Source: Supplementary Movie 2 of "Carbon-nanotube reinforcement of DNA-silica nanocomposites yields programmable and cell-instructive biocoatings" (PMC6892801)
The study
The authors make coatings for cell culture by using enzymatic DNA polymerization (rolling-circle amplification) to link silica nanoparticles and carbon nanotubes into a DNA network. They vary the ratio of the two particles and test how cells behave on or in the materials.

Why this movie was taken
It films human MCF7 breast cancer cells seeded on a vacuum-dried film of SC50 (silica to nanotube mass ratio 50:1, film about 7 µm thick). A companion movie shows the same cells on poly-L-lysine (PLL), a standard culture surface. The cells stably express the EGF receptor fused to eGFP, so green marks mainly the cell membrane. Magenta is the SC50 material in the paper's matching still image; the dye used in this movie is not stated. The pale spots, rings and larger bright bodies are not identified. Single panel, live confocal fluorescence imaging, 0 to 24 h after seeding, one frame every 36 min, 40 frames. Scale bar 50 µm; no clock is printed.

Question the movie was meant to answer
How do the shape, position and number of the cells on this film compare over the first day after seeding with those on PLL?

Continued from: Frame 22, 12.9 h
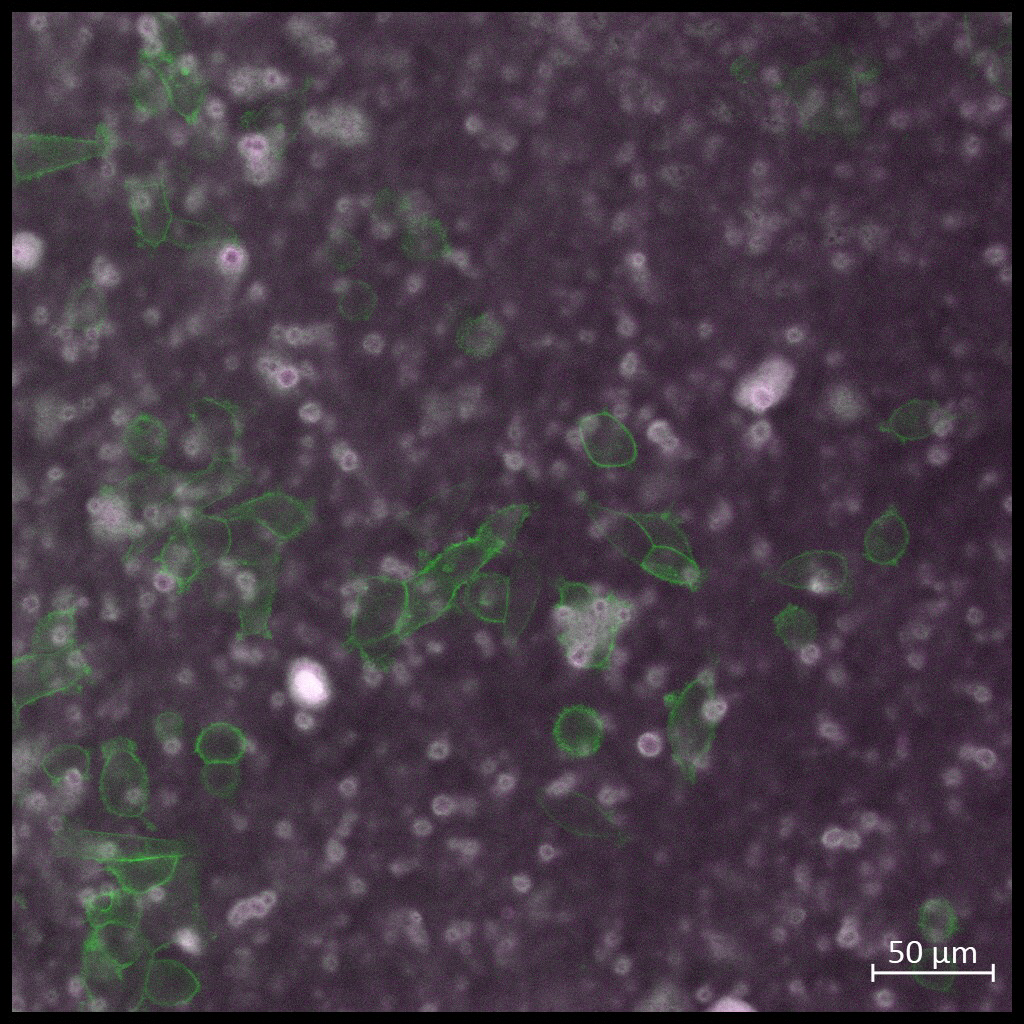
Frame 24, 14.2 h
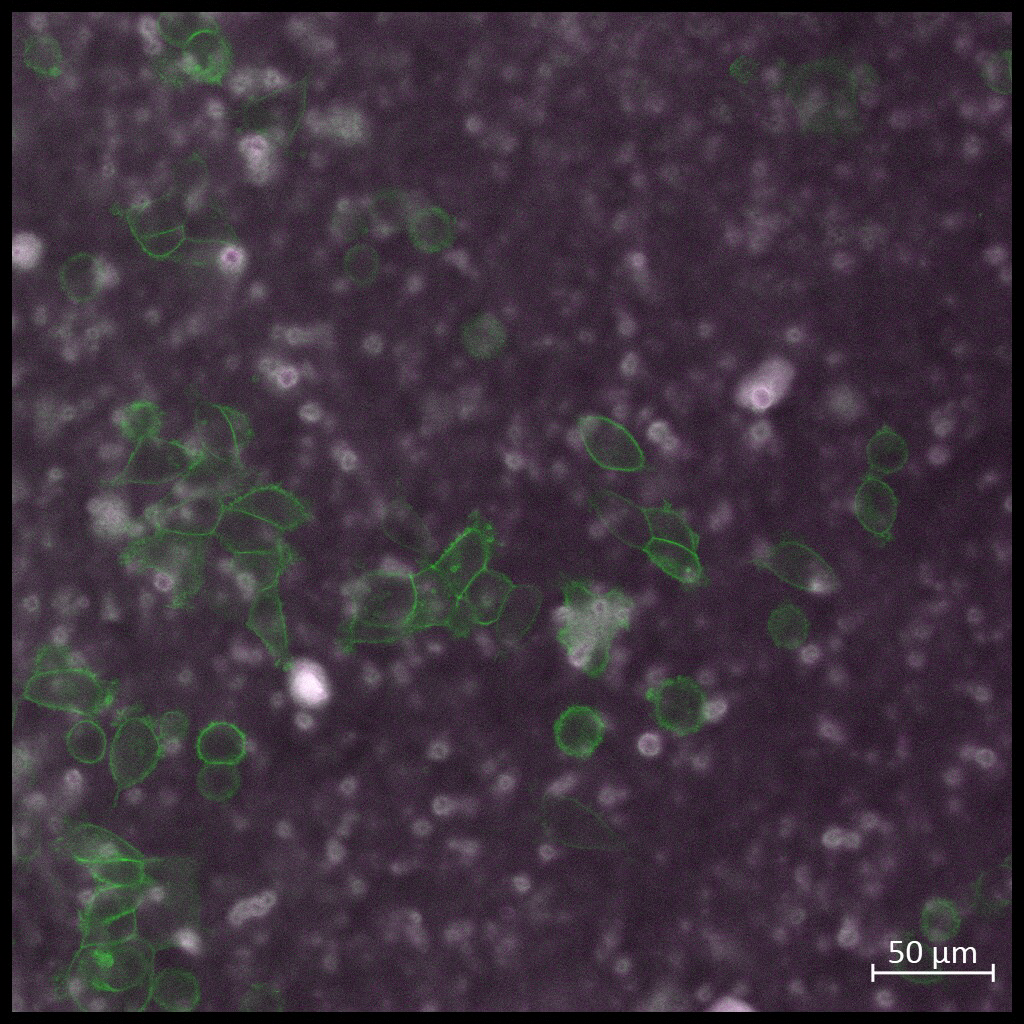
Contraction now wins in many of the cells that had just reached out, so their grip on the film is still short-lived. The spindle below and right of centre has collapsed by 13.5 h into a round, frilled body near its upper tip, then moves back about 25–30 µm by 14.2 h without respreading. Probably its lower adhesions released first. The cell at the upper left edge withdraws almost wholly out of view by 13.5 h, so its hold lasted no longer than about half an hour. The section sits somewhat higher, exaggerating roundness, but would not cause these displacements.

Near the right edge, one lemon-shaped cell rounds and the other elongates toward it until they touch.

The central strip shortens into a more compact island, while the left-centre group forms straighter shared borders and extends a tapered cell to the bright body below. At its other side, one cell flattens onto the film with a ragged edge. At lower left, a border crosses a rounded outline at 13.5 h and nearly spans it by 14.2 h, but neighbours overlapped there beforehand, so division is unproven. The round pair and lone round cell remain unspread.

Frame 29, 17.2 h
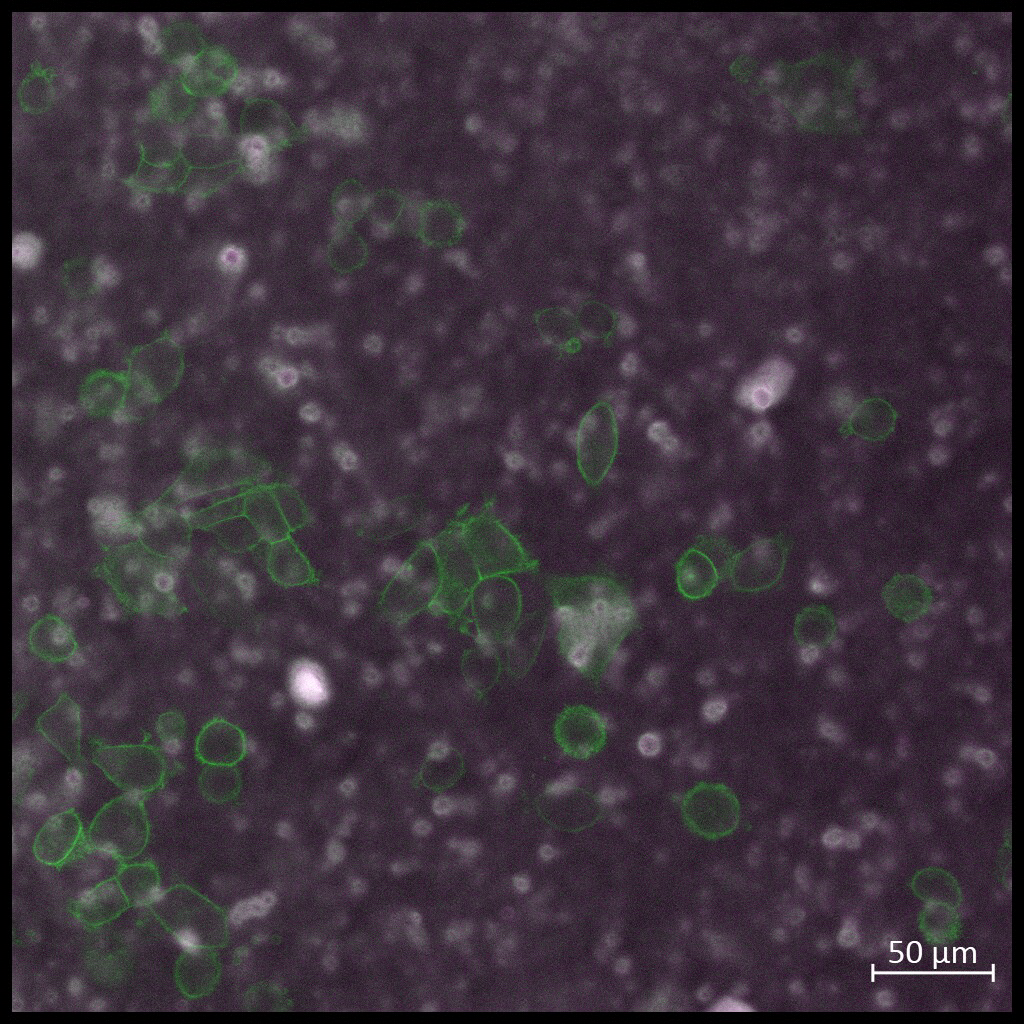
The cells keep exchanging neighbours, and they can travel without staying spread. The pair touching near the right edge parts by 14.8 h, and its members move about 75 µm apart while compact. The frilled cell below the centre turns angular, then is round by 16.0 h after moving about 45 µm, so a short spell of traction seems to be followed by contraction and release. Right of centre, two wedge-shaped cells share a straight border until 16.0 h, then pull in within 36 min: one is a 17-µm ring at 16.6 h, and its partner reappears behind it by 17.2 h. Their hold on the film gave way, but their contact did not.

Cohesion also wins elsewhere: the central strip closes into an island with straight EGFR-eGFP borders by 15.4 h and largely holds. The left-centre group withdraws its tapered cell and sheds two upper cells, yet keeps a brick-like core. At lower left, a column forms and breaks up, sending one cell upward while others join those below. The bisected oval there is probably two column neighbours leaving together, because they already shared that border.

The cell on the pale aggregate broadens again, supporting a firmer hold there. The round pair and lone round cell remain unspread.

Above centre, a round cell about 20 µm wide gives way at 14.8 h to two discs about 15 µm wide, sizes that would fit a division. They lie about 22 µm apart and cannot be followed to the doublet seen there at 17.2 h, and no cytokinesis is visible, so this too remains unproven.

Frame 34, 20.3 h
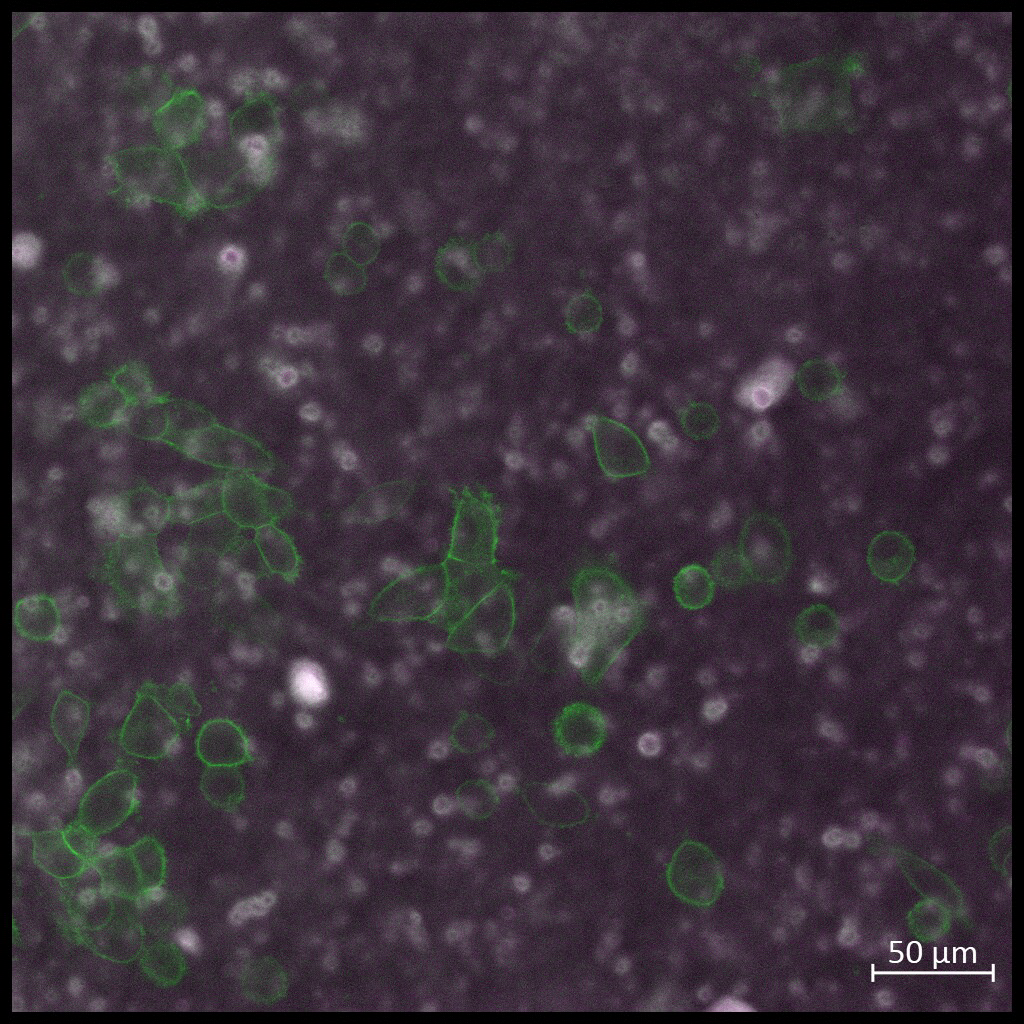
The cells are regrouping: several that had been shed find neighbours again, so cohesion recovers where traction had broken it. Above the left-centre group, the two strays move back and, with others, form a chain reaching the brick-like core by 20.3 h. At lower left, the broken column gathers into a packed island with shared EGFR-eGFP borders, probably held by E-cadherin. The central island keeps its borders while one cell extends upward to a broad, frilled end and another tapers outward, so its cells probably pull against each other without parting.

Spreading stays reversible in many cells: the frilled cell beside the round pair rounds by 18.5 h, then becomes angular again. It is not reversible everywhere. The polygon at the upper right, now roughly 1000 µm², the cell on the aggregate and the ragged-edged cell beside the left-centre core all keep broad footprints. At lower right, one of a touching pair stretches into a spindle. Several compact cells still travel 25–30 µm, while the round pair and lone round cell stay put.

Above centre, a third compact cell joins the twin outlines by 17.8 h and moves off from 19.1 h, ending about 65 µm away. The twins stay together until 19.7 h, then show as a single outline, probably because one overlaps the other or leaves the section. These are contacts forming and breaking; I still see no cytokinesis.

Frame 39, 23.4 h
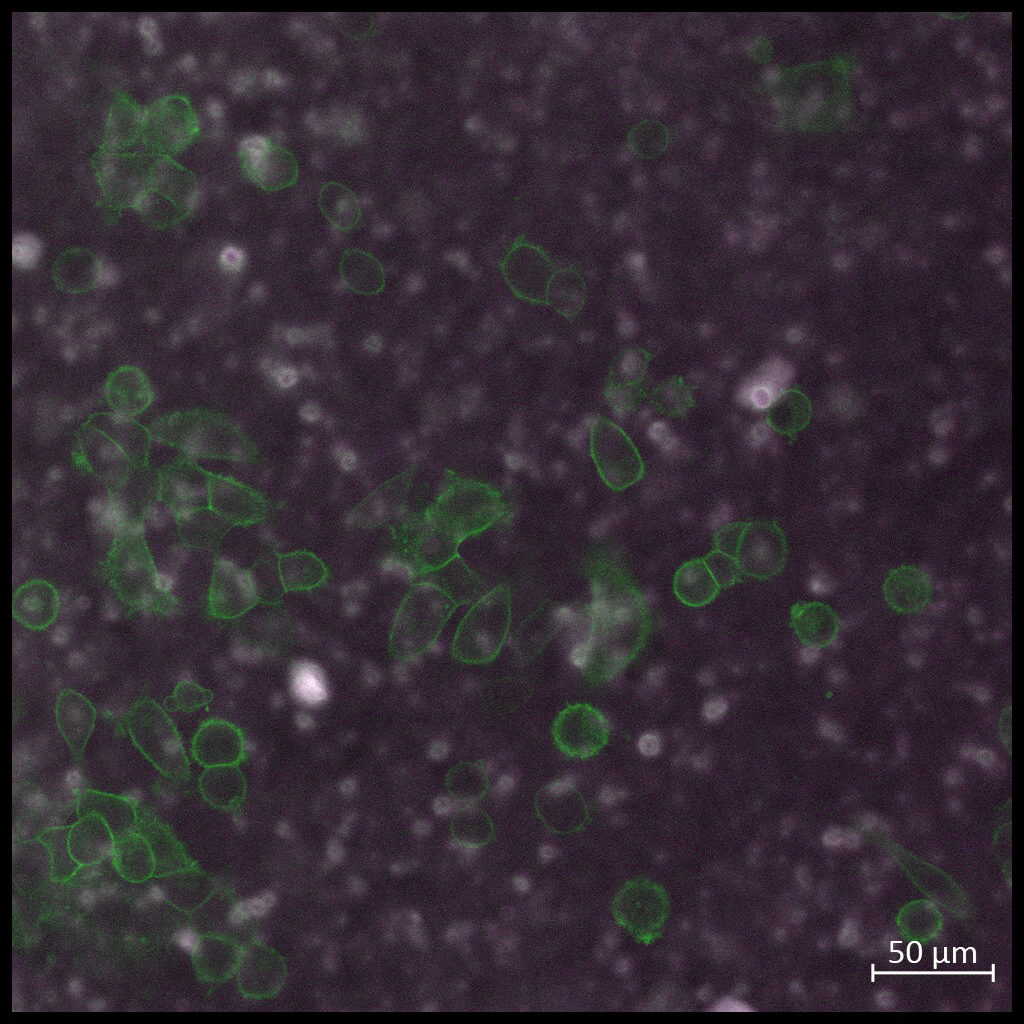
By the end of the first day, the cells still shift between compact, stretched and grouped states, and this interval shows that contacts between them can carry force. The angular cell beside the round pair touches the pair's upper member at 20.9 h. As it moves away, it draws that cell into a teardrop until 21.5 h; by 22.2 h the cell is round again. Probably a short-lived adhesion pulled on it, then gave way, and cortical tension restored the sphere, so "unspread" did not mean isolated.

The left-centre core sheds a cell that rounds at 20.9 h, and its lower neighbours break away in turn by 22.2 h. By 22.8 h they are linked to the first cell as a separate chain of three, so they lost the core but kept one another. The upper-left group packs tighter, while the central island opens between its lower cells. Four cells right of centre now share straight borders.

Above centre, the single outline shows as a doublet again at 20.9 h. The same pair was visible at 19.7 h, so this is two cells coming apart in the section, not a division. More outlines are visible than at the start, but changing focus and migration prevent reading this as growth.

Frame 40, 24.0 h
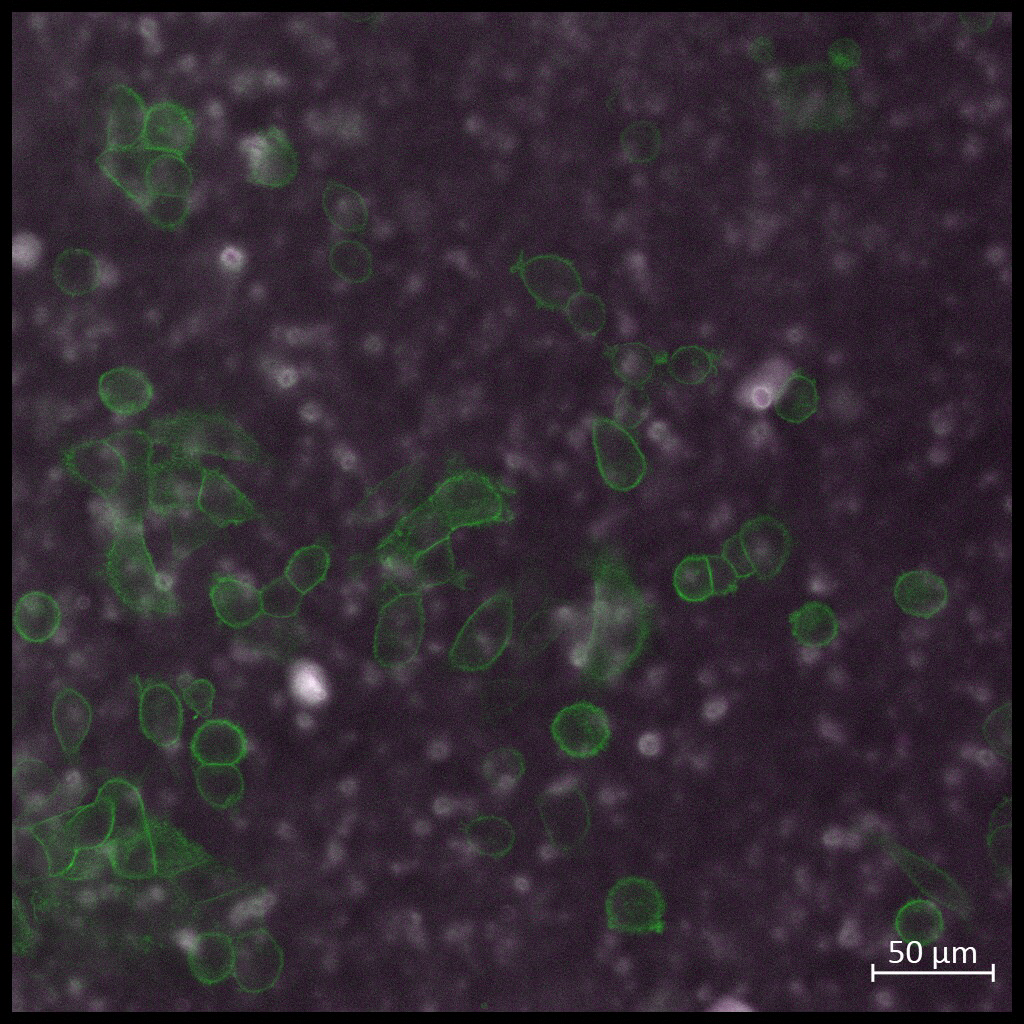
The cells end the first day without settling into one state: contraction rounds many of them, yet contacts between them often survive. The three cells that left the left-centre core lose their corners and round up, but remain a chain joined by EGFR-eGFP borders, so cohesion probably outlasts their hold on the film. Above centre, a doublet of a larger and a smaller cell likewise moves about 10 µm as a unit, with a small tuft at its rear that is probably retracting membrane. Other contacts yield: the touching pair below centre separates, and the island's two lower cells move further apart.

Beside the round pair, the elongated cell shortens to an oval, leaving a thin strand, while its small neighbour's bleb-like bulges change place. At lower left, rounded outlines instead become a stretched group with long, curved borders.

The round pair and lone round cell remain unspread. At the other extreme, the upper-right polygon, the ragged-edged cell beside the left-centre core, the cell on the aggregate and the lower-right spindle stay spread. The film therefore supports contact and movement, with spreading that is uneven: reversible in most cells but lasting for hours in a few. No division is proven, and comparison with PLL needs the companion movie.

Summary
MCF7 cells on this film balance probably integrin-based grip, actomyosin contraction and cell–cell cohesion. EGFR-eGFP shows the resulting shapes but not adhesions or actin. At 0 h most cells are compact and frilled. Some become angular by 1.2 h, but one near the centre is round again by 1.8 h. By 5.5 h cells spread and gather into islands with straight shared borders, probably held by E-cadherin. From 6.8 h islands stretch, split and re-form, and around 11 h several cells pull away. New spindles at 12.9 h include one that collapses by 13.5 h, and a spread pair right of centre pulls in within 36 min after 16.0 h. Compact cells still travel 25–75 µm, while strays rejoin groups by 20.3 h. Around 21 h a moving cell draws a round neighbour into a teardrop, suggesting that contacts carry force. Most spreading is reversible, but not all: a cell at the upper right flattens to 850–1000 µm² and stays so from about 8.6 to 24 h. At 24 h round cells, spread cells and islands coexist.

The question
Shape and position differ clearly from the companion PLL movie; number does not. On PLL some cells are elongated at first, but nearly all are round by about 5 h and stay round, with few exceptions, to 24 h; they form touching clusters, not spread islands. On SC50, spindles, polygons and straight-bordered islands appear by 5.5 h and persist beside round cells (median length-to-width ratio of separable outlines at 24 h about 1.3, against 1.1 on PLL). SC50 cells also rearrange more: images 6 h apart resemble each other less than on PLL (correlation 0.26 against 0.41), although the film haze lowers the SC50 value somewhat. So the film's grip, short-lived as it is, supports more spreading and movement than PLL does here. Visible outlines rise from roughly 45 to 65 on SC50 and 43 to 58 on PLL, similar gains that include settling, focus and migration. PLL shows one clear division at about 19 h, a round cell about 22 µm wide becoming two of about 17 µm. On SC50 I found only candidates, so growth is unresolved. One field per surface limits all of this.

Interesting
The lone round cell and the upper member of the round pair widen over 24 h without moving away, the pair's cell from about 17 to 22 µm and the lone cell from about 20 µm at 3.1 h to 23 µm. A stationary round cell on PLL widens from about 19 to 22 µm, so this is probably not a response to the film. They may be growing, swelling or slowly flattening. Z-stacks with volume, viability and cell-cycle reporters would distinguish these.

One cell stays on the pale aggregate near the centre from about 11.7 h, and is broad there at 17.2 h and along its flank at 24.0 h while others release. Aggregates may offer firmer grip through roughness, stiffness or adsorbed protein. Confidence is low: another cell crossed the same aggregate and left by 6.8 h, and the upper-right cell stays flat where no aggregate of that size is visible. Paxillin imaging and traction measurements on mapped or patterned aggregates would test this.

At lower left, a 16-µm neighbour moves inside a larger cell's outline between 0.6 and 1.8 h, and a nested outline persists there through about 11.7 h, with straight borders to its surroundings from 6.2 h. Overlap followed by insertion between neighbours fits best; entosis is possible, and a vacuole is unlikely. Continuity after 6 h is probable but unproven. Three-dimensional imaging with two-colour cells, a lysosome marker and ROCK inhibition could decide.

